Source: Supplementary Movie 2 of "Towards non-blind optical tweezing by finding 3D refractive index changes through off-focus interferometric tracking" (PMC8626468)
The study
The authors work on holding and orienting cells and cell clusters under the microscope with focused laser beams (optical tweezers) instead of coverslips or gels. A spatial light modulator splits a near-infrared laser (1.06 µm) into several traps that can be moved in 3D.

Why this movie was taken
It is one of the introductory examples of "blind" trapping, in which traps are moved without feedback about where they best grip the object. The object is a dividing B-cell, each of its two cells about 10 µm in diameter, handled by two blind traps. The intended turning is about an axis perpendicular to the optical axis, that is, an axis lying in the image plane. Single panel, grey-scale transmitted light (apparently brightfield); no fluorescent marker is mentioned. Trap positions are not marked in the frames shown. The species of the B-cell, frame interval and playback speed are not stated, and there is no clock or scale bar; the 10 µm cell diameter gives the scale.

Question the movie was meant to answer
How does a dividing cell behave when two blind optical traps are used to try to change its orientation?

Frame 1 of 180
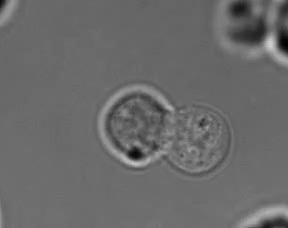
A B-cell late in division has become a two-lobed body, and it is this shape that gives two laser traps something to turn. In animal cells generally, an actomyosin ring cinches the equator after the chromosomes separate, leaving daughters joined by a bridge until abscission. Here two rounded daughters, each about 10 µm across, meet at a clear furrow. The junction still looks broad, roughly two-thirds of a cell's width, so ingression may be incomplete, or one daughter may partly overlap the other in projection; no thin bridge or midbody can be made out.

Cytoplasm and organelles refract light more strongly than medium, so a focused near-infrared beam draws them toward it. Pulling the daughters to different heights should tip the division axis out of the image plane, provided the junction transmits the force and the traps keep their grip.

The pair already appears tilted: one daughter shows a fine edge and crisp granules, while its sister has a thick halo and blurred interior, so their midplanes probably lie at different heights. A dense body near the haloed daughter's margin, perhaps a lipid droplet or other inclusion, offers a natural landmark for rotation. Neighbouring cells lie well out of focus.

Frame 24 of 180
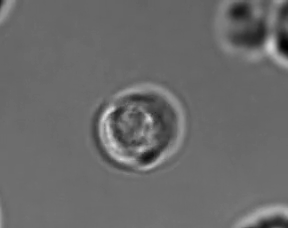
The laser traps have stood the dividing cell on end, swinging its division axis from mostly in the image plane to nearly along the line of sight. The daughters stay together as their projections slide over one another into a single disc about one cell wide, supporting the initial tilt I suggested. This is best explained by rotation rather than re-fusion: both margins remain traceable, and the haloed daughter ends on the opposite side of its sister, so the axis has apparently passed slightly beyond vertical.

The junction evidently transmits the torque, probably through the shared cortex. The dense inclusion stays at the rim, as expected for a landmark close to the rotation axis.

Turning is uneven. It starts slowly, speeds up, then stalls, even opening slightly, while the whole pair jumps sideways by roughly 4 µm toward the haloed daughter's side against stationary neighbours, before tipping further. Blind traps thus coincide with drift as well as turning, possibly because their pulls are unbalanced. An inner ring may be the furrow seen end-on, or refraction through overlapping daughters.

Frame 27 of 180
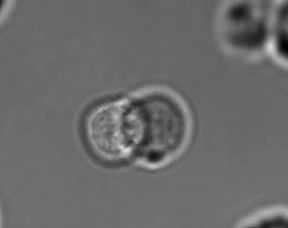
The dividing cell keeps tipping past upright, so its division axis swings back toward the image plane with the daughters on reversed sides. They pull apart in projection from a nearly complete overlap to centres roughly 5 µm apart, slowly at first and then quickly. Their outer margins move in opposite directions, the haloed daughter's less, while the neighbours stay still, so this is mainly rotation rather than drift. Separation of the daughters by cytokinesis is an unlikely cause because they still overlap.

The haloed daughter carries the dense inclusion along, confirming which cell is which. Her sister now has the opposite rim contrast, so the two probably lie on either side of the focal plane and the axis remains steeply tilted.

The inner ring narrows along the tipping direction but keeps nearly the same height, about 6 µm. A broad furrow seen obliquely would look like this, supporting incomplete ingression, though overlapping margins could also form this lens shape. The fast phase may be the pair slipping into a more stable trapped position, but unmarked traps leave this untested.

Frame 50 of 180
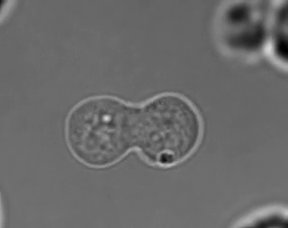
The traps have brought the division axis down into the image plane, completing nearly a half-turn since the start, with the daughters on swapped sides. The pair opens quickly into a dumbbell about 19 µm long, then overshoots: the thicker rim passes from one daughter to her sister and partly back, and a refractile granule in the sister fades and brightens again, so the axis probably rocks through horizontal. It also swings about 10° within the plane and slides a little over 2 µm toward the inclusion-bearing daughter's side before both reverse. Blind traps thus excite motions beyond the intended axis, whether from trap steering or the cell settling into its grip.

Lying flat, the pair shows that the daughters are still broadly joined. Their neck is about 6 µm wide, matching the earlier inner ring, with granular cytoplasm and no visible partition across it, so ingression is incomplete. The furrow is sharper on the inclusion's side, suggesting uneven ingression. Neck width barely changes, so turning neither visibly tears the junction nor coincides with measurable furrowing.

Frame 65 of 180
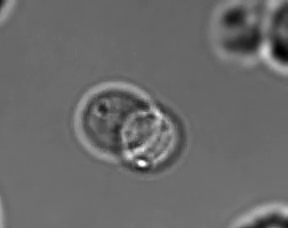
The dividing cell rests flat for more than half the interval, then tips steeply again, apparently continuing the same turn into its second half rather than reversing. The inclusion-bearing daughter, formerly haloed, now has the dark outer rim while her sister gains the halo, so each probably lies on the opposite side of focus from her position during the earlier overlap. The inclusion turns from dark to bright as the sister's granule does the reverse, which a simple focus change would not readily explain.

The daughters' projected centres close from roughly 9.5 to 5.5 µm, a tilt of about 55° if the body stays rigid. Their outer margins move inward with little net drift, so this turn looks better balanced than the first, although the axis also swings about 30° within the plane. The pause and rapid tip could reflect trap steering or delayed slippage into a new grip.

The junction survives this second tipping; the inner oval again fits a broad neck or overlapping margins, so furrow progress cannot be judged here.

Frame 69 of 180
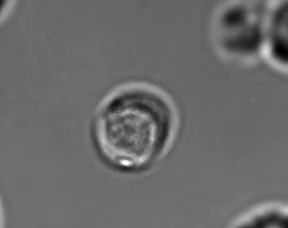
The traps carry the dividing cell to upright again, this time with the daughters apparently in the opposite vertical order, which supports one continuing turn rather than a reversal. The daughters slide over each other into a nearly single disc, then the halo moves to the other side as the axis passes just beyond vertical. It passes slightly off vertical rather than straight through, so a small tilt swings around the line of sight, probably because the two pulls are not in one plane.

The daughters shift in opposite directions by similar amounts, roughly 3–4 µm each, with little net drift and no pause, unlike the first uprighting. The inclusion stays at the rim, still bright, and moves about 2 µm with its daughter.

The inner oval rounds up but stays about 6 µm wide while the discs overlap almost completely. A simple overlap lens should approach the full 10 µm, so this favours the broad neck seen end-on, though refraction by the stacked daughters could contribute.

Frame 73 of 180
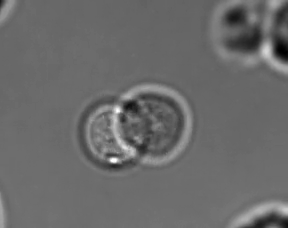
The dividing cell passes upright and tips back down, bringing each daughter toward the side she occupied at the start. Their projected centres spread from about 3 to 6 µm at a fairly steady pace; if the body is rigid, the axis is now roughly 40° past vertical. The inclusion stays bright and the sister keeps her halo, so the vertical order probably has not changed, as expected for one turn continuing beyond three-quarters.

The outer margins move apart by about 2 µm each with little net drift. The inclusion and the sister's dark granule travel similar distances in opposite directions with their daughters, suggesting that the junction turns both as one body. The axis also swings around the line of sight, a large change in direction for a small sideways error near vertical.

A bright arc now follows the sister's near margin. It could be her overlapping surface or the furrow rim seen obliquely, so the neck reading is less secure here.

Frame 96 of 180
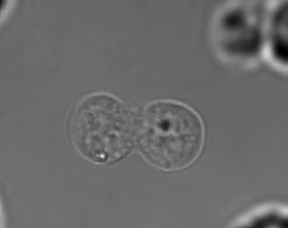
The traps bring the division axis flat again, completing nearly one full turn, with each daughter back on her starting side. Their projected centres spread from about 6 to 9.5 µm, mostly early on. The body then overshoots: the thicker rim passes from the sister to the inclusion-bearing daughter and partly back, while the inclusion goes from bright to dark to bright. The sister's granule stays dark, so the pair probably also changes height rather than purely rocking.

As it overshoots, the pair slides nearly 4 µm toward the sister's side and swings about 10° in the plane, then reverses both motions while neighbours stay still. The first flattening showed a smaller version, so blind traps seem to couple turning to translation repeatably, perhaps through trap steering or recoil into a new grip.

The junction survives a whole turn. Its neck remains about 6 µm wide and granular, with the sharper notch on the inclusion's side, so no furrowing is measurable yet.

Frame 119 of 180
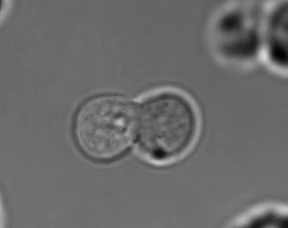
The traps carry the dividing cell through most of another half-turn, so it is now beyond its first full revolution and its daughters have swapped sides again. After the flat pause, the inclusion-bearing daughter gains the halo and her sister the dark rim, the same pairing as in the first half-turn. This supports continued turning in one direction. The inclusion goes from bright to dark while the sister's granule does the reverse, as opposite height changes in one rigid body would produce.

The projected centres close from about 9.5 µm to nearly overlapping, then reopen to about 8.5 µm, leaving the axis roughly 25–30° short of flat. This uprighting lacks the first one's pause and large drift, so the traps' pulls are probably better matched, though the axis still passes slightly off vertical.

The junction carries the torque again. Its notches remain about 6 µm apart, and the inner ring stays similar when end-on, so cytokinesis shows no measurable progress, although the remaining tilt limits that reading.

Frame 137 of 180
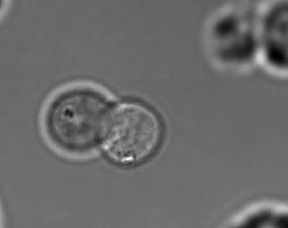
The traps bring the division axis flat for a third time and then carry it through horizontal without a visible rest, completing about one and a half turns. The halo spreads evenly around both daughters and then concentrates on the sister while the inclusion-bearing daughter gains a dark rim. The inclusion turns from dark to bright as the sister's granule does the reverse, matching the first passage through this orientation. Their projected centres open to about 9.5 µm, then close to about 7.5 µm, a tilt near 40° if the body is rigid.

Only after flattening does the pair slide roughly 5 µm toward the sister's side, speeding up while its axis swings about 15° in the plane; the neighbours shift under 1 µm. The second flattening also combined sliding with overshoot, then recoiled, so this could yet reverse. Unbalanced pulls or trap steering could explain it.

When flat, the neck is still about 6 µm wide and granular. The dark crescent that appears between the daughters later is more likely overlapping margins than a new partition.

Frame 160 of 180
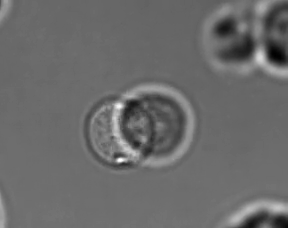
The traps stand the dividing cell upright and tip it back down, taking it past one and three-quarter turns, with each daughter again on her starting side. The inclusion stays bright and the sister keeps her halo throughout, so the vertical order is unchanged and the turning probably still runs one way. The projected centres close quickly, hover near overlap, then reopen quickly to about 5 µm, roughly 30–35° past vertical if the body is rigid. During the hover the halo closes evenly around one disc, so this passage is closer to true vertical than the earlier ones.

As the daughters close, the pair slides another 1.5–2 µm toward the sister's side; then, during the hover, it travels back nearly 7 µm against stationary neighbours, to within about 0.5 µm of where it lay before the slide began. This again looks like recoil, perhaps because unbalanced pulls let the cell lag and then catch up with the traps, or because the traps themselves moved.

The end-on inner ring is still about 6–7 µm wide, so furrowing shows no measurable progress. The bright arc continues the sister's halo across her twin on both sides of upright, favouring her overlapping margin over a furrow rim.

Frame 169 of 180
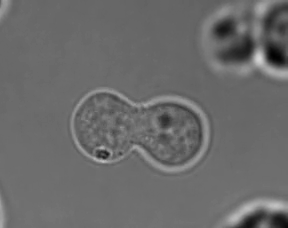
The traps tip the dividing cell down until its axis is almost flat for a fourth time, bringing it close to two full turns. The daughters' projected centres spread from about 5 to 9 µm, most of it in one quick early burst before they settle slowly. Their outer margins move apart by similar amounts with little net drift, unlike the sliding of the previous half-turn, although the axis swings about 20° within the plane.

The inclusion-bearing daughter crosses focus: her dark rim almost vanishes and returns as a thin halo, and the inclusion turns from bright to dark. Her sister keeps a thicker halo, so some tilt probably remains, with no clear overshoot yet.

As the overlap opens, the bright arc fades across the neck and the dark crescent disappears, leaving continuous granular cytoplasm. This supports overlapping surfaces rather than a new partition. The neck is still about 6 µm wide and its inclusion-side notch sharper, so repeated turning has neither torn the junction nor accompanied measurable furrowing.

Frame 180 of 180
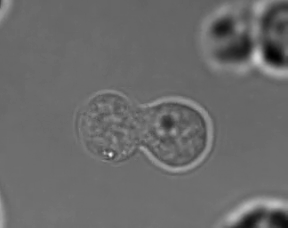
The dividing cell levels out and then probably tips slightly back, so it ends just short of two full turns. The inclusion-bearing daughter gains a thick halo matching her sister's, then nearly loses it as she crosses focus, while her inclusion goes from dark to bright. The sister keeps her halo and dark granule throughout, so the pair probably changes height as well as rocking.

The whole pair slides about 3.5 µm toward the sister's side, swings several degrees in the plane, pauses and recoils by about 3 µm, faster than it went out, while neighbours barely move. The second flattening, in this same orientation 88 frames earlier, showed nearly the same sequence and the same farthest point. The first and third, with the daughters the other way round, slid in opposite directions, so only this orientation repeats closely. That favours the steering cycle or the body's asymmetric grip over random drift, though unmarked traps cannot separate them.

The daughters remain broadly joined across a granular neck about 6 µm wide. The junction has therefore carried torque through nearly two turns without visible tearing, but the movie shows neither measurable furrowing nor abscission. Blind traps can turn this cell, but not smoothly or about one fixed axis.

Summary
A dividing B-cell acts as a two-lobed handle: the laser traps draw in its refractile cytoplasm, and the broad junction passes the torque between daughters, so the pair turns as one body. From an initial tilt of about 30°, it stands upright (by frame 24), tips over and flattens with the daughters on swapped sides (by frame 50). It is upright again by frame 69 and flat by frame 96, nearly one turn. A third flattening comes near frame 126, a fourth uprighting near frame 150, and a fourth flattening by frame 169. By frame 180 the cell has made just under two turns. Opposite focus changes in the inclusion and the sister's granule favour continuous turning in one direction. Views recur about 88 frames apart, as a regular steering cycle would produce. Within each cycle the turning is jerky, with pauses, fast tips, overshoots, in-plane swings of 10° or more and slides of about 2–7 µm. After each slide the pair returns to nearly the same place, or is returning when the movie ends, so the traps seem to keep hold of it. The neck stays about 6 µm wide, without visible tearing or abscission. Frame interval and playback speed are unstated, so no speeds follow.

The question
The movie answers this partly. The dividing cell follows two blind traps through repeated reorientation about an axis in the image plane: daughters swap sides between frames 1 and 50, return by 73, swap again by 119 and return by 160. Control is poor, because turning comes with sideways sliding (frames 1–24, 27–50, 73–96, 119–160, 169–180), rocking past flat (27–50, 73–96) and in-plane swings. The second and fourth flattenings repeat closely, but the first and third slid in opposite directions, so the cause is only partly repeatable. In the paper's movie of a single round B-cell turned the same way, that cell also slides by about 2–3 µm and returns, so a two-lobed shape is not needed for sliding. Unmarked traps leave trap steering, unbalanced pulls and slippage into a new grip unresolved, and without a feedback-guided comparison the movie cannot show that blindness causes the unevenness.

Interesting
First, the furrow shows no measurable progress: the granular neck is about 6.3 µm wide in the first and third flat views and about 6.0 µm in the second and fourth, so the small difference goes with orientation rather than time. Ingression may be stalled, perhaps by mechanical load or by trap heating, which can reach 4 °C at 100 mW under some conditions [PMC5700206], or the movie may simply be short. I am confident of the width, not the cause. Timed imaging of a myosin II reporter with and without traps would test this.

Second, the furrow is sharper on the inclusion's side in several flat views. This could mean uneven ring constriction, as in the C. elegans zygote, where anillin lets one side of the ring ingress first [PMC12013513], or deformation by the traps, since that side lies along the turning axis throughout. I am moderately sure of the asymmetry. 3D membrane and anillin imaging, before and after trapping, would separate these.

Third, the inclusion stays at one daughter's rim through nearly two turns. It could be a lipid droplet held by cortex or crowded cytoplasm, and inherited by one daughter only. The single B-cell in the companion movie carries several similar bodies, so they may be common in these cells. Its position is clear; its identity and tethering are guesses. A neutral-lipid dye, particle tracking and cytoskeletal inhibitors would test them.

